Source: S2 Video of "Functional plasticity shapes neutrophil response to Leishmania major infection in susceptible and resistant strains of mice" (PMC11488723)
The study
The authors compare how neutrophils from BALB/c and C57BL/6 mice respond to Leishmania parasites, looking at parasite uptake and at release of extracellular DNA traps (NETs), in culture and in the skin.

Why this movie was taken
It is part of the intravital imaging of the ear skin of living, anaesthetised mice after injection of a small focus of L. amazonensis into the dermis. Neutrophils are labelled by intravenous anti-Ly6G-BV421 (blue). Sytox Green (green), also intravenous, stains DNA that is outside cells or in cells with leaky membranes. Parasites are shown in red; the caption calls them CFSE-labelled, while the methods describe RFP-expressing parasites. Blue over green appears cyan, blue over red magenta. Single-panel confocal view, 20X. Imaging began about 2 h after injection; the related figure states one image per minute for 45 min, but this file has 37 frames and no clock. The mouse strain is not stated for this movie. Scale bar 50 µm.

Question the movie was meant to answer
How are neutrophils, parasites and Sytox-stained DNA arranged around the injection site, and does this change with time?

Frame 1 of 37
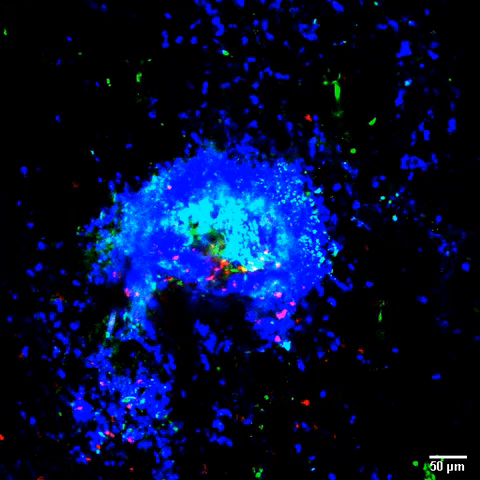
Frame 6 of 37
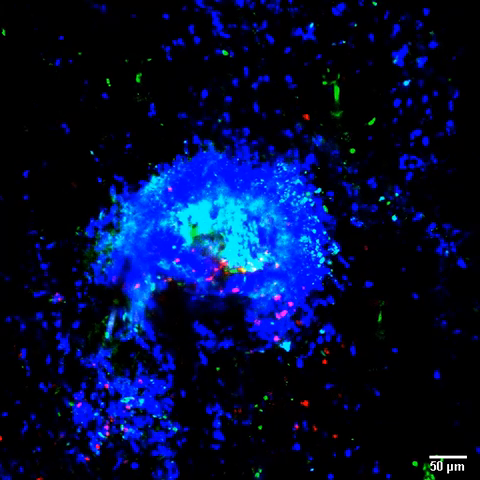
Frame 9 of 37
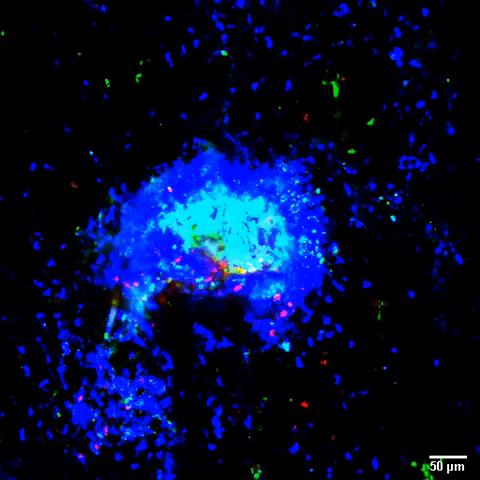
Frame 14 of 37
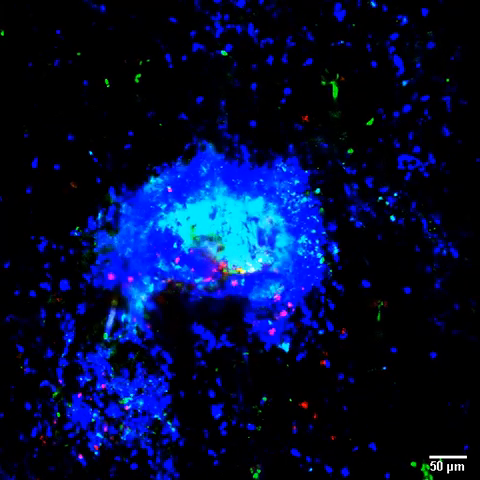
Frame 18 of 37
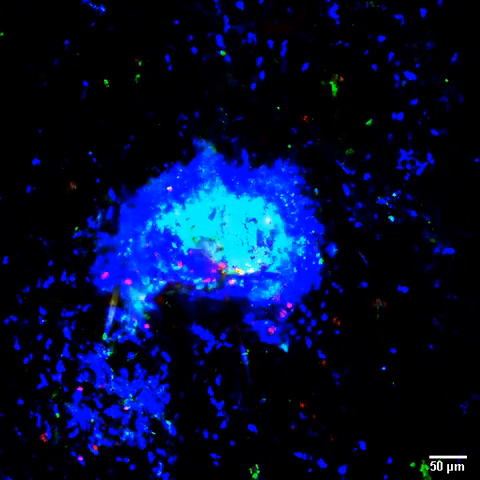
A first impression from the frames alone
Ly6G signal replaces, rather than overlays, diffuse Sytox signal in two Ly6G-poor patches of the swarm. Frames: early on, the gap beside the core and patches on the swarm's outer flank show diffuse or speckled Sytox with little Ly6G. By about frame 20 both are Ly6G-rich, and they do not take on the strong double overlap of the core, so Sytox seems to fall where Ly6G rises. The gap stays filled through later swings in core area. Knowledge: neutrophils can enter damaged matrix, and nucleases or phagocytes can remove DNA. Inference: neutrophils may be occupying and clearing the last exposed-DNA zones. Slow antibody penetration explains the Ly6G gain but not the Sytox loss; slow depth drift could explain both.

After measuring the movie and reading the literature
Neutrophil label fills gap; DNA stain stays
In one mouse-ear infection movie, one hole in the neutrophil swarm gradually fills with neutrophil label while the DNA stain there stays, and the DNA stain that fades at the swarm's edge is not replaced by neutrophil label and fluctuates with a rhythm shared across the image.

First, what could not be tested: there is no z-stack, raw data, genetic neutrophil label or DNase control for this movie, so every cause below is inferred. One measurement also goes against my own focus explanation and is given below.

The movie shows a neutrophil swarm in mouse ear about two hours after L. amazonensis was injected; S13A Fig identifies the animal as B6. The first reader saw Ly6G replacing Sytox-stained DNA in two patches. Taken whole, 0 of 2 patches do this.

The hole beside the core does fill with Ly6G signal. Its Ly6G-poor area shrinks from 1270 to 89 pixels, and no pixel goes the other way. Filling starts at the edges. But the DNA stain stays: of 777 pixels that began Ly6G-poor and Sytox-positive, only 61 lose 30% or more by frames 22-24, and 202 gain as much. About half of the initially Ly6G-poor pixels become double-positive like the core; 18% do end Ly6G-rich and Sytox-poor. Small Sytox-free islands also fill, so filling is not a response specific to DNA.

The flank does lose Sytox, 61% at matched phase. But its Ly6G-poor area is unchanged, 2832 and 2785 pixels, and Sytox falls alike where Ly6G rose, stayed flat or fell. Ly6G gain and DNA loss are not linked there.

A slow swing of eight to ten frames runs through the image. Of 68 Sytox objects outside the swarm, 57 brighten and dim with the flank, while core, hole and right rim move oppositely. Slow focus or tilt movement is the simplest cause, and tissue motion is known to mimic biology. It does not explain everything: only 7 of 68 objects fade as much as the flank, and only 1 of 32 on its side. Local depth drift is my preferred reading (about 0.65), but real local DNA loss remains possible (about 0.25). Even then, replacement by neutrophils is not shown.

The other swarm movie does not repeat the pattern (0 of 1): its Sytox-rich, Ly6G-poor zone stays Ly6G-poor while Sytox rises.

The paper plots a whole-field Sytox/Ly6G area ratio (S13C) and, in passages read, mentions neither patch. Swarms with extracellular DNA in mouse ear are known around alum. What remains is one pocket in one animal that gains Ly6G and keeps DNA; cell entry, antibody penetration and depth drift cannot be separated in a saturated single plane. The clearance reading should be dropped.

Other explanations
A. Neutrophils occupy and clear exposed DNA (reader's claim), about 0.05. For: flank loses more Sytox than most outside objects (61 of 68 lose less); mean blue in initially Ly6G-poor flank pixels rises; 18% of gap pixels end Ly6G-rich/Sytox-poor. Against: 716 of 777 gap Sytox+ pixels do not lose 30%; flank Ly6G-poor area unchanged; dG/dB unrelated; S3 shows the reverse.
B. Real flank DNA loss without neutrophil replacement (diffusion, nucleases), about 0.2. For: excess over left-side objects. Against: loss begins with a jump at f7-9 shared with focus and compression changes, and partly recovers each cycle. No test available.
C. Slow antibody penetration, gap, about 0.25. For: diffuse look, edge-inward rise, whole IgG given i.v. an hour before imaging. Against: surrounding core already saturated; S3's Sytox-rich zone never gains Ly6G.
D. Depth drift, gap, about 0.3. For: outside objects dim over the movie; Sytox-free islands also fill; dark band below gains blue. Against: gap blue ignores the swing (r 0.14) and never reverses.
E. Bleaching, <0.05: flank green recovers in each cycle and core green is stable.
F. Compression: contributor; cannot make four smooth antiphase cycles.
G. Crosstalk: too small.

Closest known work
PMC5604741 (opened, passages) is nearest outside the source: neutrophil swarms with Sytox+ extracellular DNA in mouse ear around injected alum, DNA confirmed by added DNase. Same tissue and readout; different stimulus; no gap filling in passages read. Left as new: one Ly6G-poor, Sytox+ pocket gaining Ly6G while keeping Sytox, cause unknown.
PMC11488723 (source, opened): same movie; swarms with Sytox-stained DNA.
PMC8298094 (opened, passages): zebrafish pioneer neutrophils surrounded by extracellular DNA before swarms consolidate; the DNA-first order is similar, organism differs.
PMC7660907 (opened, passages): neutrophils swarm to the sand-fly bite wound over 2.5 h; no Sytox in passages read.
PMC8302578 (opened, passages): neutrophils accumulate at injected L. major within 2 h; no DNA stain in passages read.
PMC7187339 (opened, passages): tissue motion, axial included, can mimic biological change; general support for the artefact reading, not a test of it.
Abstract only: PMC7372224 (swarming at wound core), PMC10002918, PMC4389265, PMC12542999 (NET degradation).

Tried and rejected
Replacement by pixel: dG vs dB r=+0.29 gap, -0.03 flank. Selection bias: rejected for the gap (0 px newly low), accounts for much of the apparent flank Ly6G gain (501 vs 419 px). Focus as the whole cause of flank loss: failed as a complete account (7 of 68 objects lose as much, 1 of 32 on the left). DNA-specific filling: not supported (Sytox-free islands also fill). Bleaching, crosstalk, in-plane drift as main causes: rejected. Blue Laplacian energy as a focus gauge: failed, follows compression too. Hair-shaft-like rod as an intensity standard: its green also cycles. Positive control for the Sytox measure: strong rises detected in S3. Not runnable: z-stack, unmixed raw data, labelled neutrophils, DNase.

